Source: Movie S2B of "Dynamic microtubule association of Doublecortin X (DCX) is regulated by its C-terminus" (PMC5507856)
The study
DCX is a microtubule-associated protein needed for neuronal migration. The authors use fluorescence recovery after photobleaching (FRAP) in living cells to study how DCX exchanges on microtubules, and test the role of its C-terminal region, drugs that act on microtubules, and hyperosmotic stress.

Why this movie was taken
It is the no-drug condition for the truncated protein; companion movies show it with nocodazole or taxol, and full-length DCX. COS-1 cells (monkey, fibroblast-like) transiently express GFP-tagged DCX residues 1-275, lacking the C-terminus (276-366). Green is this GFP fusion. Single panel, confocal, 63x objective, 37 °C. By the methods, ten images were taken before a small region containing microtubule structures was bleached for 1 s at full laser power, then recovery was recorded every 3 s for 60 s. No clock, scale bar or bleach box is visible in the two frames supplied; how the file's 60 frames map onto this timing is not stated.

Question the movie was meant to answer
After bleaching, does GFP-DCX ΔC fluorescence return to the bleached region, and if so how fast and how completely?

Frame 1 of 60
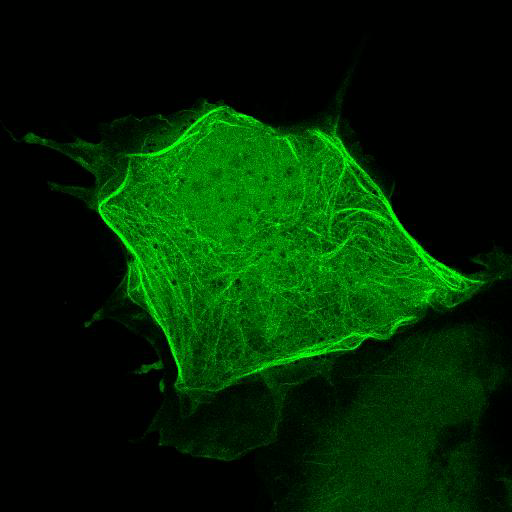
This COS-1 cell carries two linked pools of GFP-DCX ΔC: molecules bound to microtubules and molecules free in the cytosol. DCX binds the microtubule wall through two folded DC domains, and from other work it stabilises and bundles microtubules. Residues 1-275 retain both domains, so the truncated protein should still bind; what it lacks is the C-terminal tail, which may tune how long each molecule stays on. Bleaching will test this by destroying GFP but not the filaments: signal returns only as unbleached molecules diffuse in and replace bleached ones that let go. Any fraction that does not return would suggest tightly held protein.

At present the system looks unperturbed, with no region of lost signal, so this is probably a pre-bleach image. The fusion marks fine filaments through the interior and thick, curved bundles that run along the cell margins and converge at its corners. Bundling at high expression probably explains these cables, though without a tubulin or actin marker an actin contribution along the edges cannot be excluded. Diffuse signal between filaments, and over a rounded area that is probably the nucleus, indicates an unbound reservoir. The neighbouring cell expresses far less and shows few distinct filaments.

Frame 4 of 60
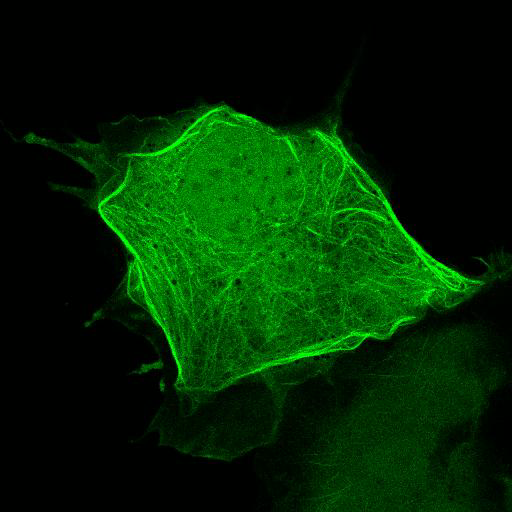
The cell has abruptly lost GFP-DCX ΔC signal from one short stretch of microtubule bundle, because the bleach has just been delivered. The inner end of the wavy bundle beside the nucleus stayed bright through frame 3; it now stands out from its surroundings only about a quarter as strongly. The loss is not confined to the filament: the cytosol beside it has fallen to about 70%, and a shallower deficit grades outward over roughly half a nuclear diameter, as expected when free bleached molecules diffuse away and unbleached ones diffuse in. A bundle merely bending out of focus would not produce that halo. Signal far from the bundle is unchanged, so the reservoir is largely intact.

The rod and the arch keep almost all their contrast, and the unbleached outer part of the wavy bundle dips only slightly, which shows how local the bleach was. Whether the filaments inside the spot survived cannot be seen until signal returns. At the contact with the neighbour, a broad ruffle has changed into several spikes, a bigger change than between other neighbouring images, so a pause for the bleach probably separates frames 3 and 4.

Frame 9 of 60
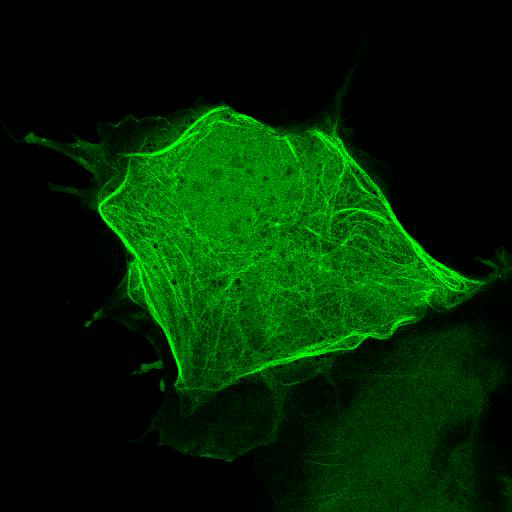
Free GFP-DCX ΔC is refilling the bleached patch beside the nucleus, but the bundle itself is barely reloading. Cytosol beside the bleached segment rebounds from about 70% to 86% of its starting level by frame 5 and to about 91% now, while the wide halo closes, as expected of a fast-diffusing unbound pool. The segment's contrast above that cytosol rises only from about a quarter to about a third of its original value, leaving a faint trace along the old track.

Unbleached molecules are therefore reaching the site without restoring the bundle. Either many bleached molecules still hold their binding sites, or part of the bundle was broken or displaced around the time of the bleach; signal from DCX alone cannot separate these. The outer part of the same bundle, just beyond the spot, is back to nearly full contrast and now looks like a bright stump where the bleached stretch begins.

Elsewhere the marginal cables, rod and arch barely move, while fine filaments between nucleus and arch shift slightly, as flexible microtubules would. The network therefore shows no general loss of binding.

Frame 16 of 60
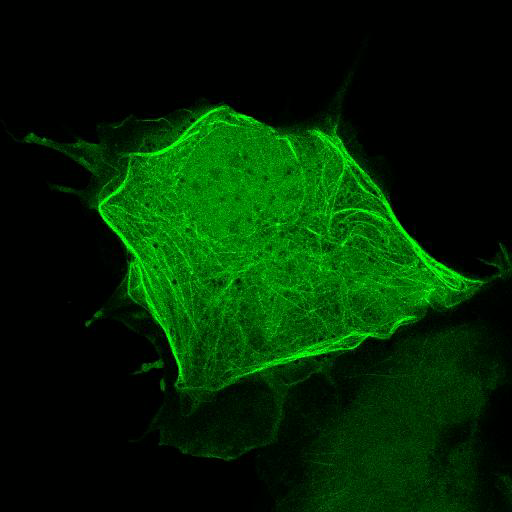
Free GFP-DCX ΔC has almost finished refilling the cytosol around the bleached segment, yet the segment has gained no more bound signal. Cytosol beside it is near 95% of its starting level and the wider halo has closed. Its contrast above that cytosol is still only about a third of the original, no higher than at frame 9. The faint trace looks slightly brighter because its background has brightened, not because more protein has loaded onto it.

This separates the two pools: the unbound one is freely mobile, while the bound signal has stalled. A shortage of unbleached protein can no longer explain the gap, which leaves slow release of bleached molecules, or fewer filaments at the site, as the main possibilities.

No second abrupt loss occurs. The outer part of the same bundle, the rod and the arch keep their contrast, and fine interior filaments shift slightly between them, so the network shows no sign of disassembly.

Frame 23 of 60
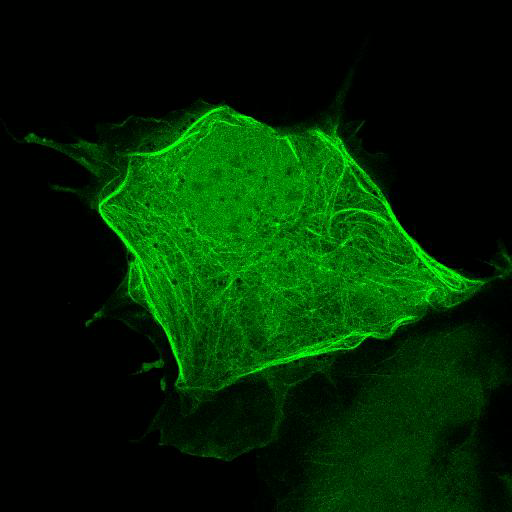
GFP-DCX ΔC has settled into a lasting difference between its two pools at the bleached site: the cytosol is close to its starting level, while the bundle segment stays at about a third of its original contrast. If the filaments were intact and exchange were quick, bound signal would have followed the free protein back. Its failure to do so fits either a fraction held much longer than this or local loss of part of the bundle. The sharp start of the bright, unbleached outer part is compatible with both.

The remaining network keeps moving a little: strands beside the nucleus bow slightly and those beneath the arch rearrange, probably bent by motors or cytoplasmic flow, while the marginal cables, arch and rod barely move. The cell edge is also active. A small, faint spike has appeared outside the corner above the arch, and the thin sheet beside it has begun to spread.

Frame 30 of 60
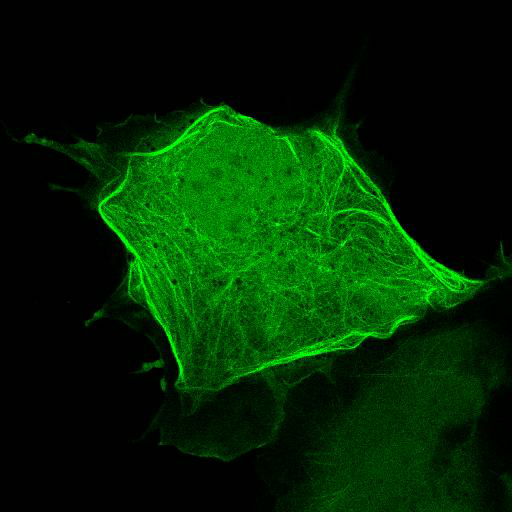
GFP-DCX ΔC still has not reloaded onto the bleached segment of the wavy bundle. Bound signal there remains about a third of its original contrast, with no slow rise since about frame 9, although the cytosol beside it is now back to about its starting level. A tightly held fraction would have to release too slowly to register over this stretch; filaments lost from the spot would give the same flat line.

The flexible part of the network is what moves most. Strands running from the corner above the arch down past the nucleus change their bend and partly cross, probably pushed by motors or cytoplasmic flow, though slight focus drift could contribute. The outer part of the wavy bundle, arch and rod keep their contrast, as expected for bundles that were not bleached. The faint spike outside that corner has shortened, so the protrusion is probably retracting.

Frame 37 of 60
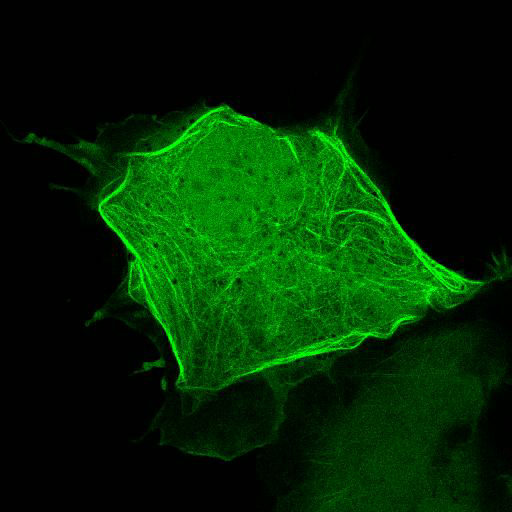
GFP-DCX ΔC shows no slow second phase of recovery: the bleached segment stays at about a third of its original contrast while the surrounding cytosol is fully refilled. The small rise in brightness at the site is shared with the cytosol around it, so it does not report new binding.

The thinner filaments go on rearranging. Strands descending from the corner above the arch shift slightly, within a frame of thicker bundles that moves much less.

The nuclear area carries diffuse fusion signal about as bright as the cytoplasm, broken by broad dim patches and small dark spots that have kept the same places since frame 1. Such fixed exclusions fit nucleoli or other nuclear bodies better than drifting vesicles and favour some truncated protein being inside the nucleus, though cytoplasm above or below could contribute.

Near the contact with the neighbour, faint spikes fan out, probably short filopodia. A thin spike is again distinct outside the corner above the arch, so that edge keeps protruding.

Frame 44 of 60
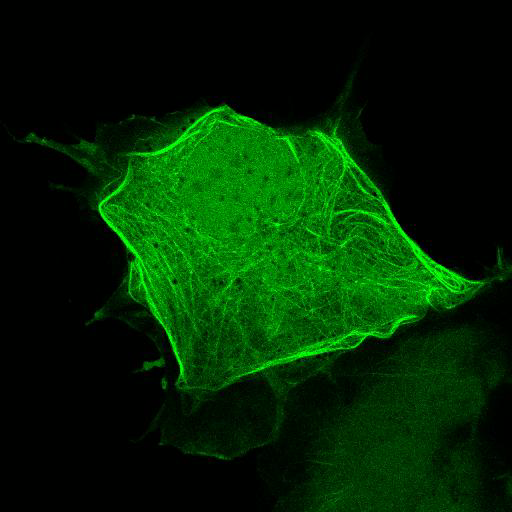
GFP-DCX ΔC bound signal remains stalled at the bleached segment, at about a third of its original contrast, so the long steady phase is an incomplete return on this bundle rather than a completed one.

The thick bundles are not fully static. The concave marginal cables on both sides of the cell and the arch have crept toward the cell interior by roughly half their own width since the start, too slowly to notice between neighbouring images. Slow inward creep of concave edge cables fits contractile tension, probably from actomyosin, acting on them; without an actin marker the force remains a guess. Fine strands descending from the corner above the arch continue to shift by bending.

Outside that corner the thin sheet has spread to nearly twice its starting area, carrying a slender spike, so the edge advances as a lamella while the cable behind it draws in. Near the neighbour, the fan of spikes has reduced to one distinct upright spike; the others probably retracted, folded or left the focal plane.

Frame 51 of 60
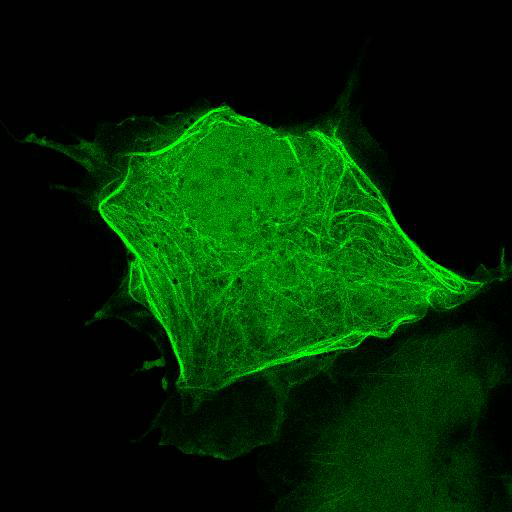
GFP-DCX ΔC still does not return to the bleached stretch of bundle, which stays at about a third of its original contrast, and no second abrupt loss appears. Diffuse signal around it is slightly above its starting level, so supply of fluorescent protein is not what limits the bundle.

The marginal cables and arch continue their slow inward creep, and thin filaments keep bending between them. Outside the corner above the arch the slender spike has gone while the thin sheet keeps spreading, as if the protrusion had been retracted or absorbed into the advancing lamella.

Over the nucleus, the broad dim patches and small dark spots keep their places and depth, again favouring nucleoli or other nuclear structures, and so some nuclear protein. In the thin sheet just outside the cable on the nuclear side, a small dark spot has appeared in the last few images, perhaps a vesicle arriving or entering focus. Near the neighbour, the upright spike persists and a small protrusion reappears beside it.

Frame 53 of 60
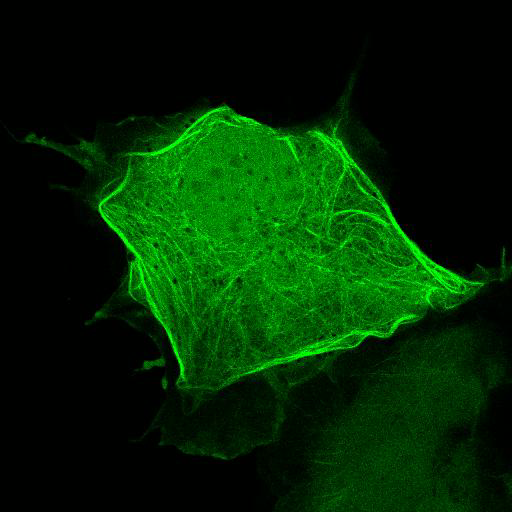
GFP-DCX ΔC shows no meaningful change over this short interval: the bleached segment remains a faint trace at about a third of its original contrast, the bright outer part of the bundle still begins where the bleached stretch ends, and there is no sign of a second bleach. With the cytosol long refilled, the bundle's recovery is incomplete at this point.

The fine filaments shift slightly between the cables, arch and rod, none of which moves visibly in so few images.

Over the nucleus, the broad dim patches and small dark spots stay put, as they have throughout. That fits nucleoli, or other structures that exclude the fusion, better than freely moving vesicles, though it does not prove a nuclear pool. The small dark spot outside the cable on the nuclear side is unchanged, and the upright spike near the neighbour persists.

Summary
GFP-DCX ΔC behaves as two pools in this cell: a freely mobile cytosolic one that refills the bleached site, and a bound one that, on the bleached bundle, does not recover fully. Through frame 3 the fusion marked fine filaments, curved bundles and thick marginal cables. At frame 4 the bleach cut the inner end of the wavy bundle beside the nucleus to about a quarter of its contrast, with a graded halo in the surrounding cytosol. Cytosol beside the segment rose from about 70% to 86% in one frame, about 95% by frame 16 and its starting level by about frame 31. The segment reached only about a third of its original contrast by about frame 9 and stayed flat to frame 53. The outer part of that bundle, the rod and the arch kept their contrast.

Thin filaments bent and shifted throughout. The side cables and arch crept inward by about 2-3 pixels, while a thin sheet outside the corner above the arch spread to about twice its area. Frames 54 to 60 repeat frame 53, so the file holds three images before the bleach and 50 after. Fifty images do not match 60 s at one per 3 s, so frames are not converted to seconds.

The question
Fluorescence returns, but mainly as free protein. Cytosolic signal returned fast and essentially completely; the bundle's own signal returned to about a third within a few frames and then stalled. A depleted reservoir cannot explain this, because signal far from the bleach never fell and the local cytosol refilled.

Two explanations remain: bleached molecules held for longer than the movie, or filaments broken or displaced around the time of the bleach. In a companion movie of another GFP-DCX ΔC cell, a bleached bundle regained most of its contrast by the same measure, as did one in a full-length DCX cell. General tight binding of the truncated protein is therefore less likely than something particular to this bundle, but this movie does not decide it. From other work, removing the C-terminal tail slightly raises affinity for microtubules but slows accumulation on the lattice [PMC9122500]. One bundle per cell cannot test that; it needs curves from many cells, ideally with a tubulin marker to show whether the bleached filaments survive.

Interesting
First, the thick cables follow inward-curving margins, meet at corners and slowly creep inward, resembling contractile actin arcs. The truncated protein may bundle microtubules along actin, or label actin directly. From other work, the missing C-terminal tail is implicated in regulating microtubule-actin interactions [PMC9122500], so an actin association without it would be informative. The pattern and creep are clear, their cause uncertain. Tubulin and actin co-labelling, with latrunculin, blebbistatin and nocodazole, would separate these.

Second, the nuclear area is about as bright as the cytoplasm, with dim patches and dark spots that stay fixed throughout, possibly nucleoli and other nuclear bodies. Some truncated protein probably enters the nucleus, though cytoplasm above or below could contribute. In glioma cells, DCX enters the nucleus through a signal mapped to residues 47-70 [PMC7017634], which this truncation retains. Confidence is moderate. A DNA dye, a nucleolar marker and z-stacks would test it, and bleaching the nucleus alone would show whether its pool exchanges.

Third, the dim neighbour shows mostly diffuse signal, with a few fine filaments and no thick cables. Bundling may therefore require high expression, but two cells cannot establish that, and focal height or cell shape may differ. Measuring bundle thickness against GFP level in many cells, with tubulin staining, would test it.

